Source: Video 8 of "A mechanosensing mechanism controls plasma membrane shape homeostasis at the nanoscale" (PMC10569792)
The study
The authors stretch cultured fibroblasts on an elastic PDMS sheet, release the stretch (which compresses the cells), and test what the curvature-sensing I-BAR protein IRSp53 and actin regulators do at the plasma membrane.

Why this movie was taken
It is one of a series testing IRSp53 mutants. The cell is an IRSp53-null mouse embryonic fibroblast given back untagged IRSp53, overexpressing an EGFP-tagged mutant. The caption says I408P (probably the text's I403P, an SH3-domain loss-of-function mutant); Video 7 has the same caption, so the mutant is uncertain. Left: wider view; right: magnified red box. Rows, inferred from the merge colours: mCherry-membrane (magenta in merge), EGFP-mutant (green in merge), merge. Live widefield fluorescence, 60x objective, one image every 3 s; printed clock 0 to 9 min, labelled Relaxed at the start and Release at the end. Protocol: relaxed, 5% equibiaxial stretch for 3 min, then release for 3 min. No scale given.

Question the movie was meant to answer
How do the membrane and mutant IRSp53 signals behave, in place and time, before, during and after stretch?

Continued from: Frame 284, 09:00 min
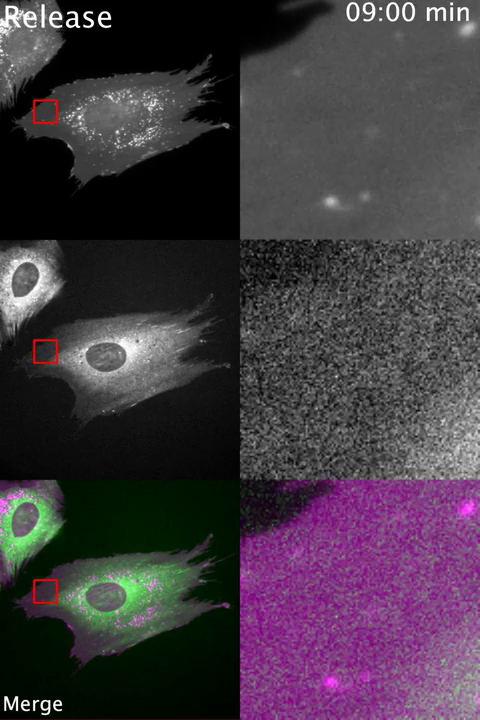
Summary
A fibroblast's plasma membrane barely stretches, so the cell must use reserves when pulled and deal with surplus membrane when released. At rest (0 to 2 min), the mCherry-membrane marker was smooth across the thin periphery apart from a few vesicle-like spots. At 3 min the cell had lengthened with its substrate by about 5%, and it held that state through 5 min without visible bulges, probably having drawn on folds too small to see.

By 06:00 the stretch was undone, about four times as many membrane spots dotted the thin lobes, and the margins had become scalloped: most likely evaginations storing the surplus. They then faded slowly, keeping about two thirds of their contrast at 07:10 and under half at 09:00, while the lamella marker dimmed by only a tenth. Small spots went first, but the brightest also lost about half. The scallops flattened, and bulges along one margin merged into a persistent streak. The magnified spots moved inward at least twice as far as the neighbouring cell did, so the thin lobe probably also drew in slightly. The EGFP-mutant stayed mainly diffuse; the sharp darkening after 06:00 was background fading, and its own signal fell little.

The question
For the membrane, the movie answers it well: the contrast between 05:00 and 06:00 shows bulges appearing across the cell, and 06:42, 07:33 and 09:00 show slow, uneven fading. In earlier work on fibroblasts, stretch-induced reservoirs were resorbed within about two minutes by an actin- and ATP-dependent process [PMC4490354]; this cell is incomplete at three.

For the mutant, the answer is partial. Combined images show it modestly enriched beside all five main magnified spots at 06:00 to 06:12, and beside three of them, more weakly with time, until about 08:00. Averaged over the thin lobes it is also enriched. It never builds up, and none is measurable by 08:30. The stretched phase shows no clusters, but much of the view near the cell body is saturated. A companion movie labelled ΔI-BAR also shows enrichment at bulges, so this need not be I-BAR binding and could be cytosol filling them. Untagged IRSp53 and the lack of a cytosolic volume marker prevent conclusions about SH3 function.

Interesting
1. Bulges elongate and join: a row along the long margin fuses into a branched streak between 06:42 and 08:00, and a curved band joins the brightest magnified spot to its companion (07:27, clearest from 08:42). Flattening membrane may spread into folds, or tubules may be drawn from it. Confidence is high that bulges merge at the margin and low on what the bands are. A surface-only dye, endosome markers and microtubule depolymerisation would test it.

2. EGFP at one bulge disappears together with its membrane (by 06:33), and other patches weaken as their bulges shrink. This is expected of binding or of volume filling. Confidence is moderate. A freely diffusing fluorophore of another colour in the same cell would separate them.

3. The processes do not regain their resting shape: a rounded lobe at 00:00 is a thin spike at 03:00 and still at 09:00, and EGFP streaks seen near the processes from 3 min persist. One stretch may cause lasting edge retraction and reinforce adhesions or actin bundles. Confidence is low, because focus changed. Volumetric imaging with paxillin and actin markers, against unstretched controls, would test it.

